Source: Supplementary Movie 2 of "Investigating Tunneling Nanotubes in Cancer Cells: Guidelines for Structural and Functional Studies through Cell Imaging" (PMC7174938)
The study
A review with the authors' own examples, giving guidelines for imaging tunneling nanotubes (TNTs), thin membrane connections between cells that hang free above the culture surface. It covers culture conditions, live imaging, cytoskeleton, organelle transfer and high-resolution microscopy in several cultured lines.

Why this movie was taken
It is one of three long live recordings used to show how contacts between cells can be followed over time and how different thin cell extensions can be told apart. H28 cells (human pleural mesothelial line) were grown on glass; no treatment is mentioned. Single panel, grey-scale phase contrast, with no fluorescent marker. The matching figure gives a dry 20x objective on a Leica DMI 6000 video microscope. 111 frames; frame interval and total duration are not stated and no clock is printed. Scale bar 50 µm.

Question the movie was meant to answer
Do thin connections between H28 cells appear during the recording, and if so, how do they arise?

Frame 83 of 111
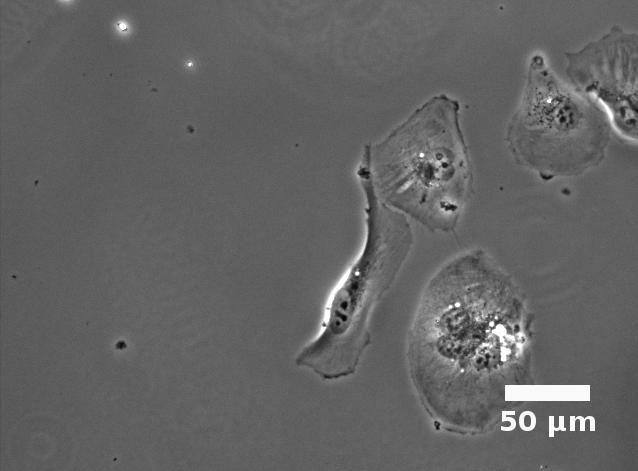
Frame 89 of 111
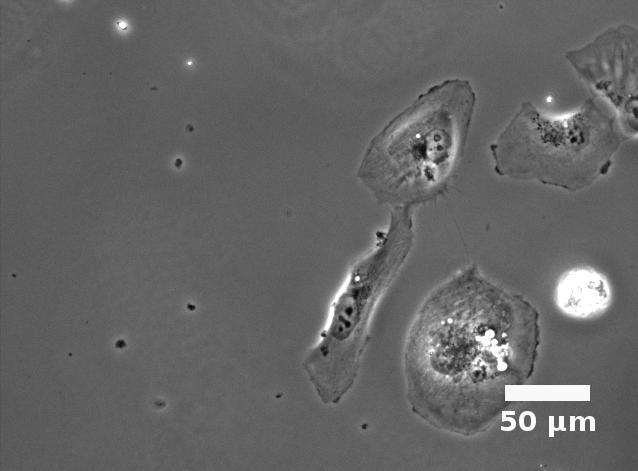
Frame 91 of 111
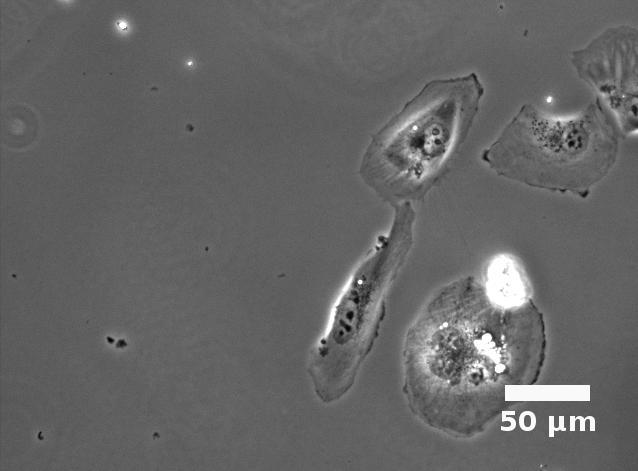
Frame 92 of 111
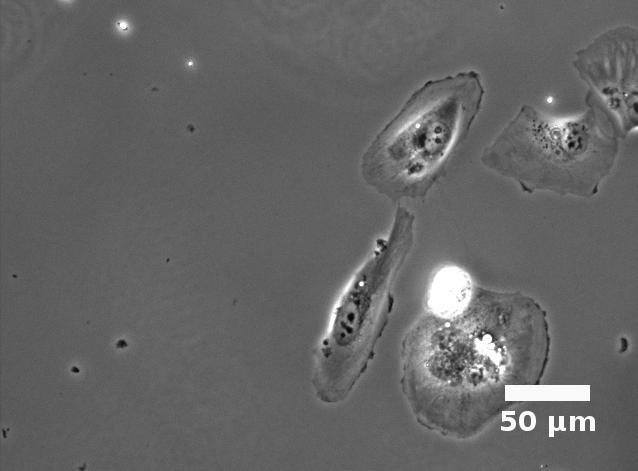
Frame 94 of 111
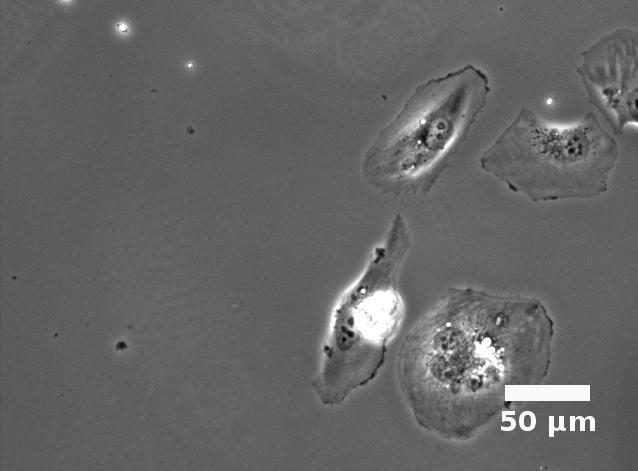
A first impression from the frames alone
The longest thread behaved as partly free and partly stuck, and it was one of a fan of fibres. Frames: a contact neck thins to a hair-like line by frame 83 and lengthens to about 40–45 µm by frame 89. It dims as the giant cell's apex blunts. Around the time a rounded cell passes over its root, only the half near the giant cell swings sideways. The line later stays fixed on the glass while the left-hand cell leaves. Several similar fine spikes leave the same margin at frames 89–95. Established: nanotubes are non-adherent and retraction fibres are anchored. Inference: one thread may pass through a suspended state and then collapse onto glass, or have stuck and free segments together, so a single snapshot could classify it either way. The neighbouring spikes favour a retraction fibre that happened to end at another cell.

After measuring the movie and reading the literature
A cell-to-cell thread, part stuck, part free
In one thread, which the source paper labels a nanotube, one half swung sideways while the other half stayed put, and the line was then left motionless for about an hour as the cell moved off, so at least part of it behaved like a fibre stuck to the glass.

This is one thread, in one movie, with no height measurement, so the central word 'stuck' is an inference from motion.

Two H28 cells that had touched drew apart, and their last contact thinned to a line about 40 µm long. Figure 4 of the source paper marks it with a blue arrow and calls it a tunnelling nanotube formed by cell dislodgement. A nanotube should hang free above the glass; a retraction fibre is stuck to it. The first reader said this thread did both.

The motion is there. In the first 20 minutes the part of the line clear of the cells moved about 3 µm sideways. From frames 88 to 91 it was straight. By frame 94 the half nearer the giant cell lay 1 to 4 µm to the side, while the half nearer the upper cell had not moved. The bent shape was the best fit in 12 of 12 frames over the next 55 minutes or so. Even and odd frames measured separately agree, and away from a speck on the old path the straight line is gone.

Some measurements did not help. Frame 93 is hidden by a rounded cell's halo. The line is weak at s=20 and s=40, where a neighbouring fibre confuses the trace. A two-line fit was inconclusive until the speck was recognised, and the nearby-speck drift control failed across the swing. An injected line was recovered at the later position at s=45-62 and none was found there beforehand, but a line as faint as the later one would be only marginally detectable. A switch to a neighbouring fibre is therefore unlikely, not excluded.

The cause is untested. The giant cell's apex withdrew off the thread's axis, and a free segment would follow it while a stuck one would not; the rounded cell passed at the same time. Fine spikes along the same margin, and a line left in place as the cell withdrew, are ordinary retraction-fibre features.

The nearest paper opened says mesothelioma nanotubes rarely touch flat substrate and bend where they meet scaffold fibres. Anchoring on pillars, bending by tweezers and fibres left behind are also known. What is left is a small caution: this one arrowed nanotube was probably partly adherent. It did not repeat in 2 of 2 other movies, one of them not a real test. Confocal or interference-reflection imaging of separating cells would settle it.

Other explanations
(a) The thread snapped or retracted at 92-94 and a neighbouring fibre is seen afterwards, about 13%. For: frame 93 is masked, the later line is weaker, fan fibres exist. Against: before the swing no second line lies on the bent path at s=45-62 (-0.15, scatter 0.46), while an injected line of 1.5 was recovered as -1.65. A line as faint as the later one (about 0.8-1.0) would be only about 2 scatter units, and at s=35-45 the test is too weak to use, so this is not excluded.
(b) A suspended nanotube that collapsed onto the glass in stages, about 10%. For: early 3 µm shift and dimming. Against: no height data, and the near part was already immobile while the line was still attached.
(c) Suspended throughout, about 4%: would have to hold a bend for about 55 min with no support.
(d) Drift, halo or compression ghost, about 3%: the bent path is absent in 30-60 and 108-111, and two specks near the line stay within about 0.3 px sideways between 94-96 and 97-105. Their positions before the swing were contaminated, so the same speck control failed across the swing; what remains is the far-speck registration and the unmoved near part.

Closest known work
Nearest: PMC9030013 (opened). Mesothelioma nanotubes on flat substrate hang about 3-5 µm up and rarely touch it; on nanofibres they touch and bend. Same: bends at contact points. Differs: scaffold fibres, not flat glass, and no thread swinging on one half only.
PMC5455910 (opened): nanotubes anchor on silk micropillars and change direction; no time course.
PMC9806176 (opened): nanotubes bent sideways with tweezers; one example stays bent after release, so a held bend alone need not prove adhesion.
PMC3310865 (opened): ARPE-19 dislodgement nanotubes, not attached, whose ends curl up and withdraw; here the line stays in place.
PMC11187097 (opened): retraction fibres break and residues stay in place after cells leave.
PMC6997949, PMC13237313 (opened): non-contact as a TNT criterion; dislodgement as a formation route.
PMC11035862 (opened): H28 TNT1 without substratum contact.
Left as new: only the time course in one thread on flat glass, with one part moving and one not.

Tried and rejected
Two-line fit at s=45-62 after the swing: inconclusive; a speck on the straight path contributed, resolved outside the speck rows. Speck control across the swing: failed, because positions before it were contaminated. Neighbour fibre at about -10 px as a drift control: positions -9 to -11.5 but too weak to rely on. Hidden-line injection at s=35-45: recovered -0.64 from 1.5 against a scatter of 1.02, unusable. Bent line pointing at the dot: misses by about 4 px, claim dropped. Rounded cell as proven cause: dropped. Timing inside frame 93: masked. Repeats in Movies 1 and 3: none.

